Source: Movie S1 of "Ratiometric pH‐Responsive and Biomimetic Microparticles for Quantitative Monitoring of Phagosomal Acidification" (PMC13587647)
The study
The authors make oil-in-water lipid droplets, about 8 µm wide, that carry a fluorescent pH probe, and present them to macrophages to follow the pH around each droplet during phagocytosis.

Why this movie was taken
It is the live example of one droplet and a RAW 264.7 mouse macrophage expressing LifeAct-mCherry (F-actin), untreated, at 37°C on a spinning-disk confocal. The droplets carry LipH (red, surface pH probe, brighter at acidic pH), G-Lipid (green, pH-insensitive dye in the oil core) and anti-biotin IgG-AMCA (magenta, surface ligand for Fcγ receptors). Four panels, left to right: transmitted light with LipH; a yellow channel with LipH (yellow is not labelled, most likely F-actin); LipH alone; G-Lipid with IgG-AMCA. The clock runs from 00:00 to 07:00, apparently min:s; the fourth panel still reads 00:00 in the last frame, so it may be a still image. Frame interval not stated. The scale bar value is not given for the movie (10 µm in the related figure).

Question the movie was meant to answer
Does the LipH signal of a droplet change while it interacts with a macrophage, and if so, when relative to the actin signal around it?

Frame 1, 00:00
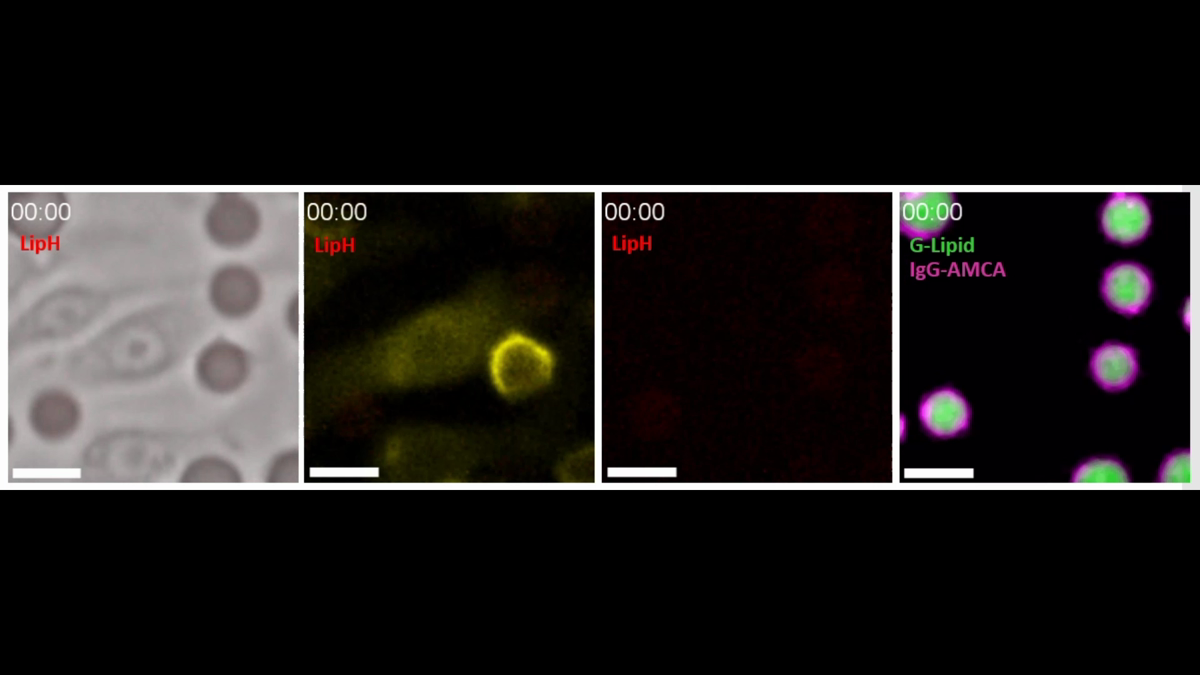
The macrophage at the centre is part-way through engulfing an IgG-coated lipid droplet: F-actin (the probable identity of the unlabelled LifeAct channel) forms a bright cup around the droplet at one end of the elongated cell, strongest where the droplet meets the cell and far weaker, almost a gap, on part of its outer side. In this plane the cup therefore looks still open away from the cell body. The free droplets near this cell carry the same IgG shell around a G-Lipid core but have no such ring, so the actin reflects a local response of the cell rather than a property of the droplets. One more droplet, cut off by the edge of the field, has a faint actin outline of its own.

In other work on macrophages, IgG clusters Fcγ receptors, and Syk, PI3-kinase and Rho-family GTPases then drive Arp2/3-dependent actin assembly, pushing a membrane cup around the target. Actin usually comes off as the phagosome seals and matures, while the V-ATPase pumps protons into its lumen. LipH sits on the droplet surface, so it should report pH in the narrow space between droplet and membrane, and the experiment asks when that space acidifies relative to the actin.

For now LipH on the ringed droplet is no brighter than on its free neighbours, so its surface has probably not yet acidified. Time zero is not first contact, and one optical section cannot show the whole cup.

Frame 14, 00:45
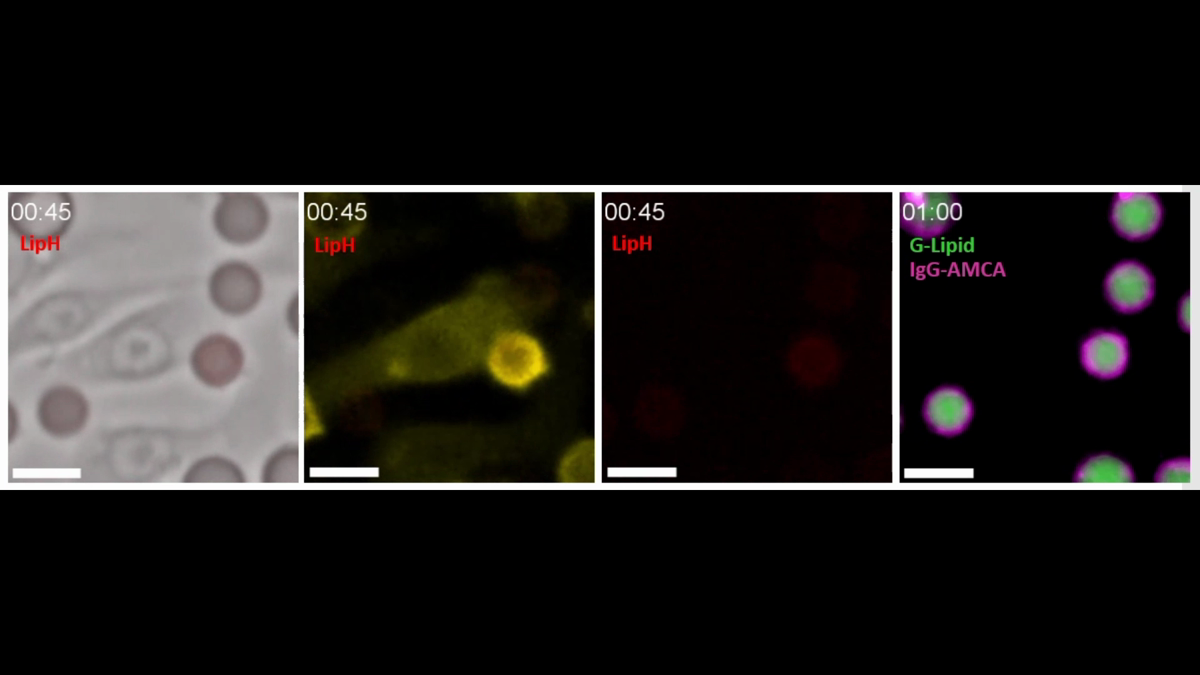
The macrophage probably closes its cup around the droplet, and the droplet's surface then begins to acidify. The gap left in the actin on the outer side narrows by 00:15. By 00:30 F-actin covers the droplet's outline, and the brightest patch of all sits where the gap was, as if the cup's lips have met there. A focus shift could contribute, and closure itself is not visible without a membrane marker, but in other RAW cells taking up IgG beads of this size actin also concentrates last at the site of sealing [PMC4634337]. By 00:45 the actin next to the cell body is already fading, while the outer side stays dense. The droplet also moves slightly toward the cell body, consistent with inward pulling.

LipH on this droplet roughly doubles above background at 00:30 and rises clearly by 00:45, while the free droplets stay dim. G-Lipid does not rise with it, and actin over the droplet falls between 00:30 and 00:45 while LipH climbs, which argues against focus or actin bleed-through. Protons are therefore probably accumulating in a space just sealed or nearly so, by V-ATPase or another source, while actin is still dense: acidification has not waited for actin to clear.

The droplet at the field's edge gains a brighter actin ring, but no LipH signal yet.

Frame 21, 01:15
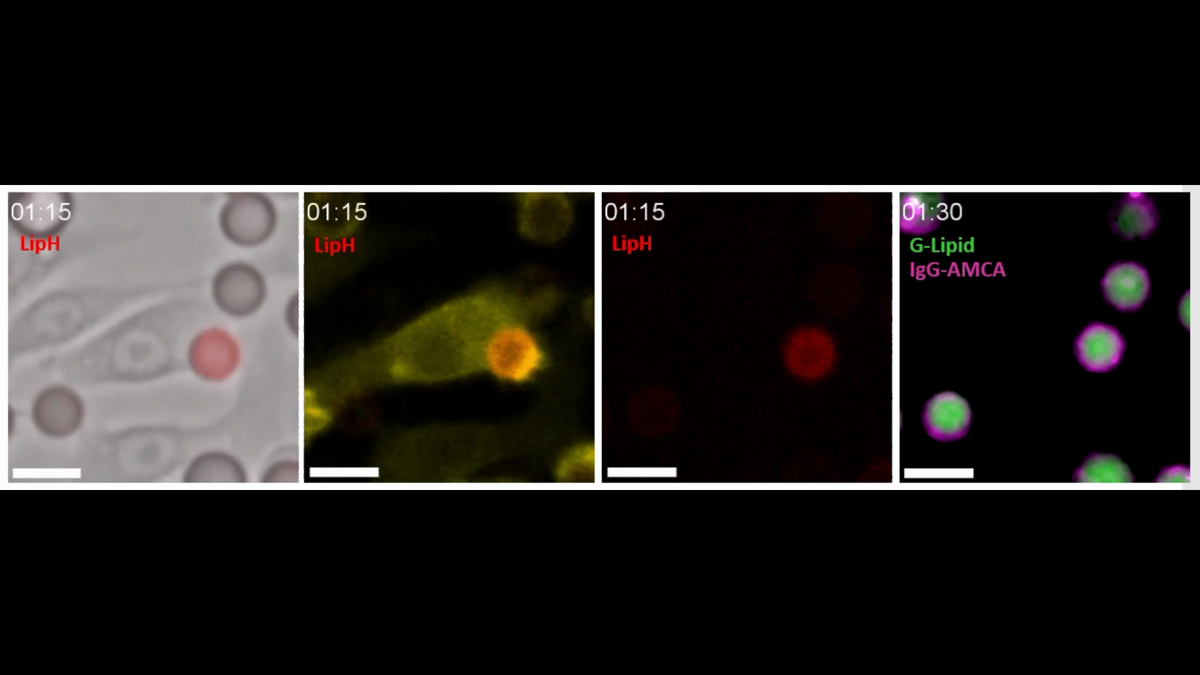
The new phagosome is now acidifying quickly while its actin coat comes apart. LipH on the engulfed droplet rises by about half by 01:00 and then almost doubles by 01:15, around the whole droplet; the free droplets beside it stay dim. A rise on all sides fits a sealed compartment in which proton pumping outpaces leak, probably through V-ATPase, although closure itself is not visible.

F-actin keeps thinning on the side facing the cell body while the outer side stays densest, peaking there at 01:00 before it too falls by 01:15, with short points still at the outer edge. The base of the cup is therefore disassembling before the region that probably closed last, as in other RAW macrophages taking up IgG beads of this size, where actin leaves the base first and lingers only at the sealing site [PMC4634337]. Acidification began while this loss was only starting and accelerates during it.

Other droplets are drawing actin too. On the one at the field's edge actin has grown into a bright cap, and LipH begins to rise there by 01:15, with the cap still bright. The far droplet of the stack of three gains a faint actin outline without a LipH rise, though it is also leaving focus.

The G-Lipid/IgG panel is not a still here: its clock runs 15 s ahead, so it is only an approximate control.

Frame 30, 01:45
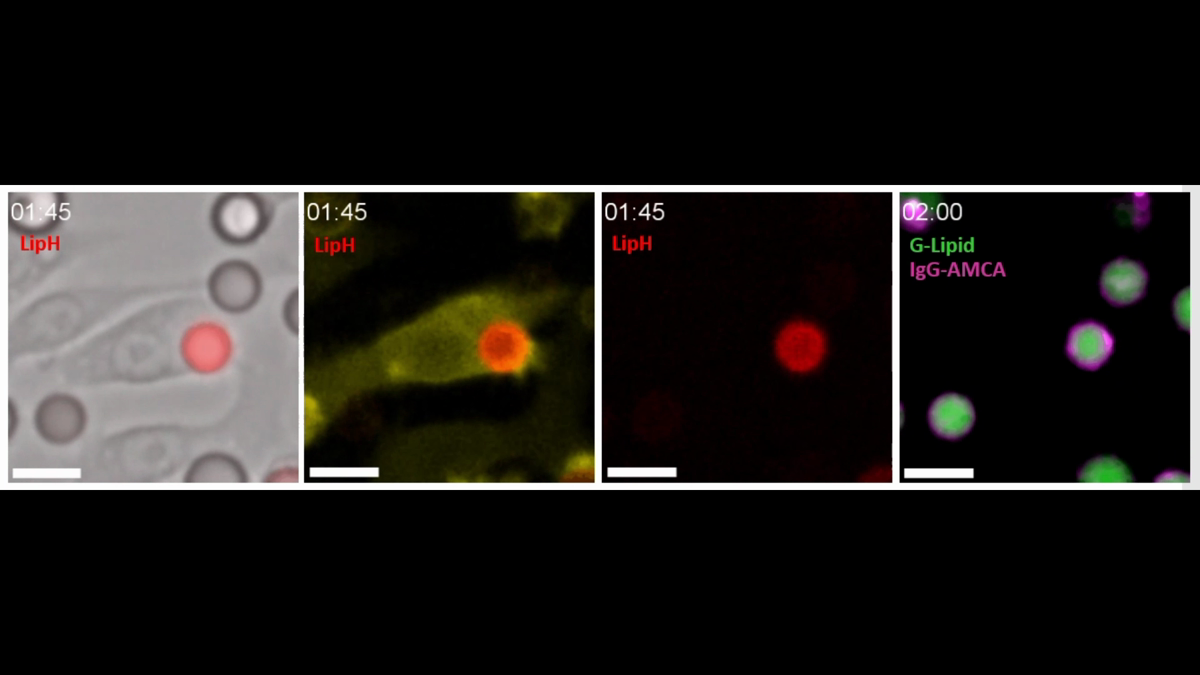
The phagosome keeps acidifying as it sheds its actin and is drawn into the macrophage. LipH on the engulfed droplet climbs again at 01:30 and again at 01:45, while the free droplets nearby stay near their faint baseline. The signal is now slightly stronger at the droplet's edge than at its centre, as expected for a surface probe in a thin, acidic space all round. Continued proton accumulation implies little leak, probably with V-ATPase still pumping.

F-actin has largely gone from the side facing the cell body and persists mainly as a patchy crescent on the outer side, which also shrinks. The droplet moves toward the nucleus, which itself hardly moves, so the cell really is pulling it in, by actomyosin or early microtubule motors. The remaining actin may mark the closure site or cortex behind it.

The droplet cut off by the field's edge repeats the sequence: LipH rises strongly beneath an actin cap that is still bright at 01:45. Acidification under dense actin is therefore not peculiar to one phagosome.

The IgG shell looks thinner, but it does so on uningested droplets too, so this is not evidence of ligand loss.

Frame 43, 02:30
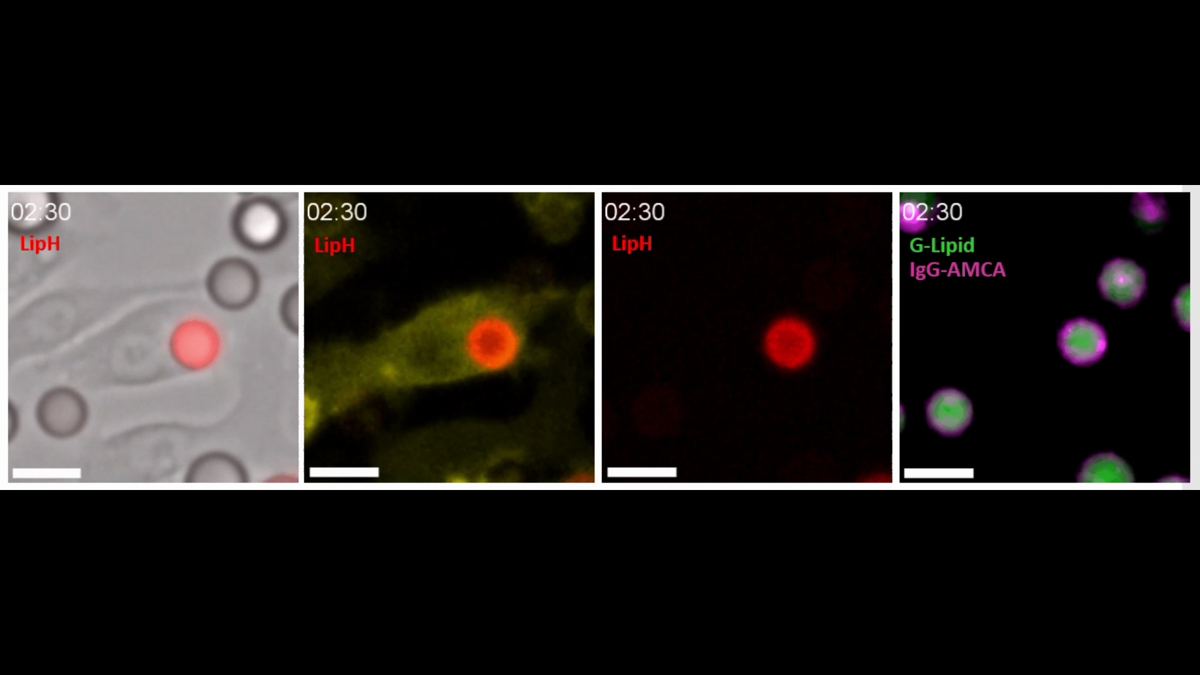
The macrophage finishes stripping actin from the phagosome and draws it closer to the nucleus, while acidification continues more slowly. The F-actin crescent and points on the outer side dwindle at 02:00 and are nearly gone by 02:15, leaving only a faint wisp. The rest of the cell's actin signal hardly changes, so the coat is being lost locally rather than by bleaching or focus. The edge droplet loses its bright cap over the same minute while its LipH stays high.

The engulfed droplet moves inward by about a fifth of its diameter while its nearest neighbour barely shifts. Roughly half of this brings it closer to the nucleus; by the end the nucleus has begun to move the same way. Movement that continues as the coat disappears makes pushing by that actin less likely and fits pulling by microtubule motors or cortical contraction.

LipH still rises, but in smaller steps than before 01:45, and remains strongest at the rim. Pumping may be nearing balance with proton leak or buffering, or the probe may be approaching its limit. G-Lipid, whose clock now matches, does not brighten. Most of the LipH rise so far thus came before actin was fully lost.

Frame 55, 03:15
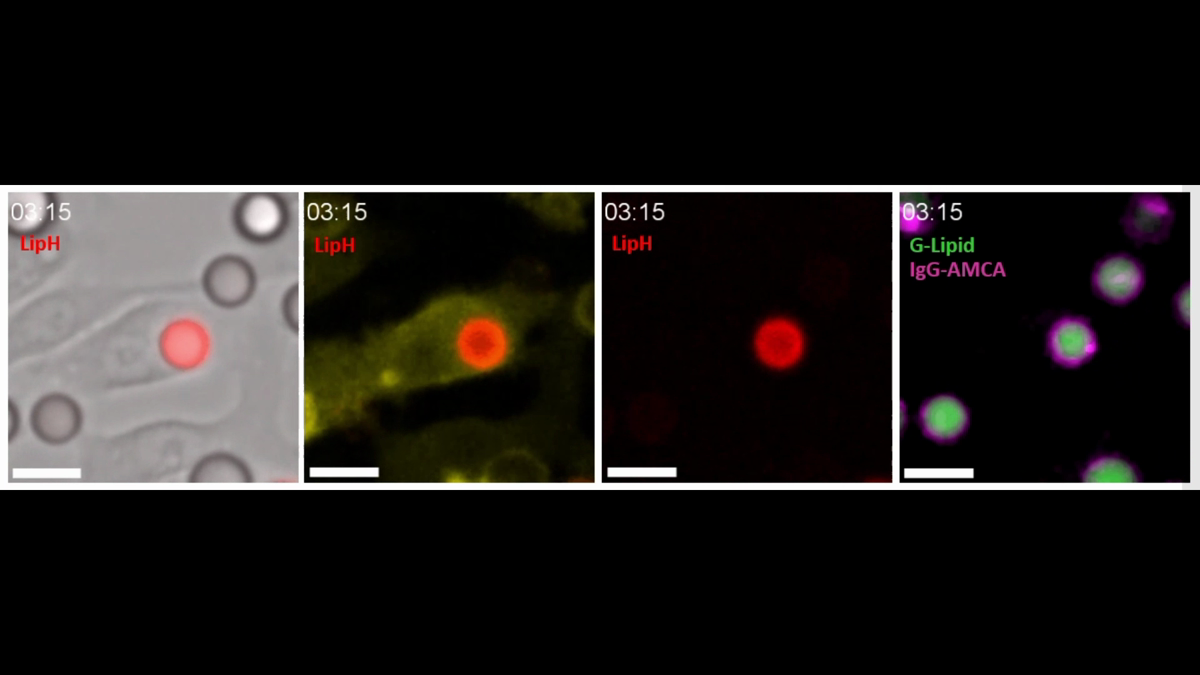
The phagosome now holds its acidity without a visible actin coat, and the cell body around it shifts as a whole. LipH, strongest at the droplet's rim, rises only a few per cent from 02:30 to a maximum around 02:45–03:15, extending the earlier slowdown into a plateau while the free droplets beside it stay dim. Proton pumping, probably by V-ATPase, may now be balanced by leak and buffering, or the probe may be near its limit; LipH alone cannot separate these.

The last wisp of F-actin on the outer side fades into the cytoplasmic level and no new coat forms. The droplet moves about a fifth of its diameter, but the nucleus moves back by almost as much, so the gap between them stops closing. This looks less like transport of the phagosome through the cytoplasm than like retraction of this end of the cell, carrying phagosome and nucleus together, probably by cortical contraction.

IgG remains on the droplet, with a bright patch staying on its outer side, so the ligand is not visibly stripped and the droplet rotates little. G-Lipid brightens on uningested droplets too, so this is probably focus.

A faint actin outline also appears around a droplet beside a neighbouring macrophage, possibly an early engulfment, without a LipH rise there yet.

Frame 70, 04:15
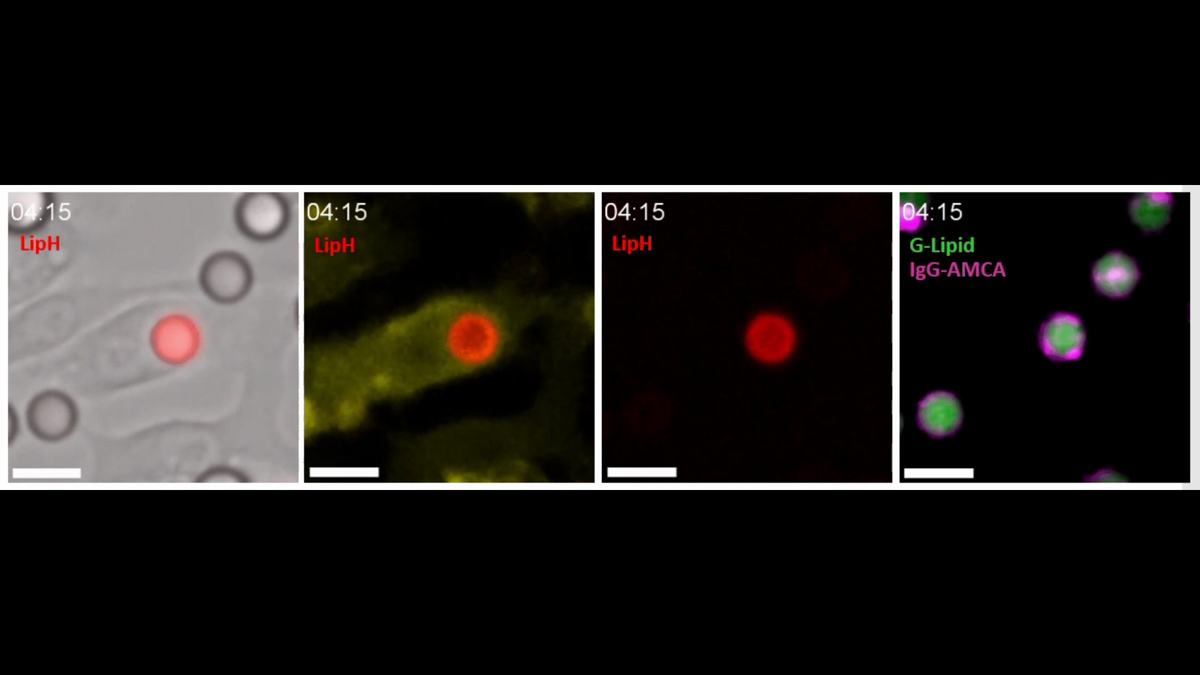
The macrophage keeps its phagosome acidic and free of a visible actin coat, but LipH has passed its plateau and falls at every time point from 03:30, by about a sixth in all by 04:15. The rim is still the brightest part, and uningested droplets remain far dimmer. A rise in pH is possible if leak or buffering now exceeds proton pumping, but bleaching or a focus shift could also explain a steady loss of this size.

The droplet shifts by about a fifth of its diameter, and the nucleus moves with it, so the distance between them does not change: the cell body is still retracting as a unit rather than carrying the phagosome inward. F-actin patches on the far side of the nucleus become a pair around 03:45, then one fades and the other weakens. They are probably transient cortical or adhesion structures, perhaps linked to this retraction, rather than renewed phagosome actin.

IgG forms several patches, and the bright outer one moves steadily round the rim in one direction, by roughly an eighth of a turn. The phagosome's contents are probably rotating slowly, although ligand redistribution could contribute. The droplet beside the neighbouring macrophage largely leaves view, so its possible engulfment cannot be followed.

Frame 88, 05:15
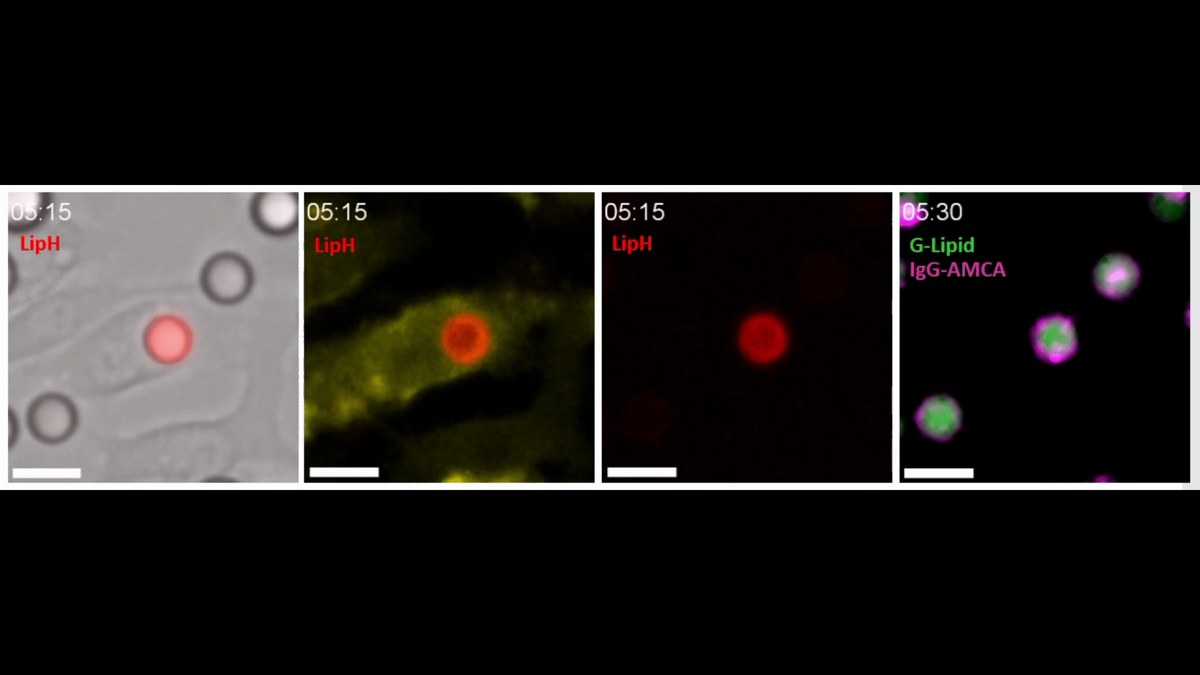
The phagosome keeps its place beside the nucleus while LipH continues a gradual decline from its plateau, though the engulfed droplet still far outshines the uningested ones. Since 03:15 it has lost about a quarter of its signal. The free droplets, although faint, dim by about a sixth over the same period, so bleaching or slow defocus probably explains part of the loss. A modest pH rise, if proton leak or buffering outpaces pumping, could account for the rest.

The droplet moves by roughly a sixth of its diameter, mostly before 05:00, while the two nearest uningested droplets barely shift. The nucleus, however, moves almost as far in the same direction, so the phagosome comes no closer to it. Retraction of the cell body, pulling both along, explains this better than motor transport of the phagosome alone. No F-actin coat returns.

IgG remains patchy around the droplet, and its bright patch moves further round the rim in the same direction as before. A steady turn like this suggests slow rotation of the droplet, although IgG patches on a free droplet also change shape.

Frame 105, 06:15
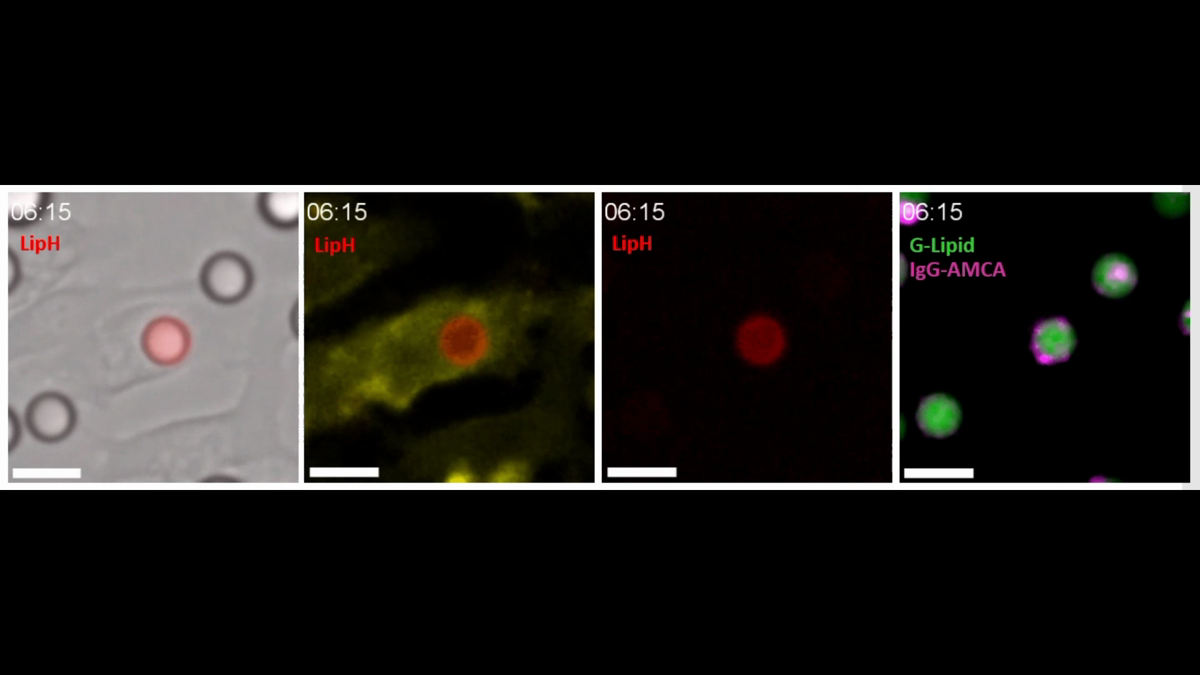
The phagosome stays acidic relative to the uningested droplets, but its LipH signal falls further, slowly to 06:00 and then by almost a third in one step at 06:15. The step lowers rim and centre in equal proportion and leaves the droplet's outline sharp in transmitted light. G-Lipid in the same droplet is unchanged and cytoplasmic F-actin does not drop, so defocus and a general loss of light are both unlikely. A dip in the LipH channel alone cannot be excluded, as the free droplets are too faint to show one reliably. A sudden pH rise is also possible: in other macrophages, proton consumption linked to NADPH oxidase gives brief alkaline swings in the phagosome [PMC7829662]. One time point cannot decide. IgG thins on free and ingested droplets alike from 05:45, so that loss is not phagosomal digestion.

The droplet barely moves, and nor does the nucleus beside it: the cell body has nearly stopped retracting. The strongest IgG patch has turned further in the same direction and now lies on a side nearer the cell body, consistent with continued slow rotation.

No actin coat returns. Instead, F-actin gathers across the nucleus from the phagosome, and a small bright protrusion emerges from the cell edge by 06:00, then broadens: probably local cortical remodelling unrelated to the phagosome.

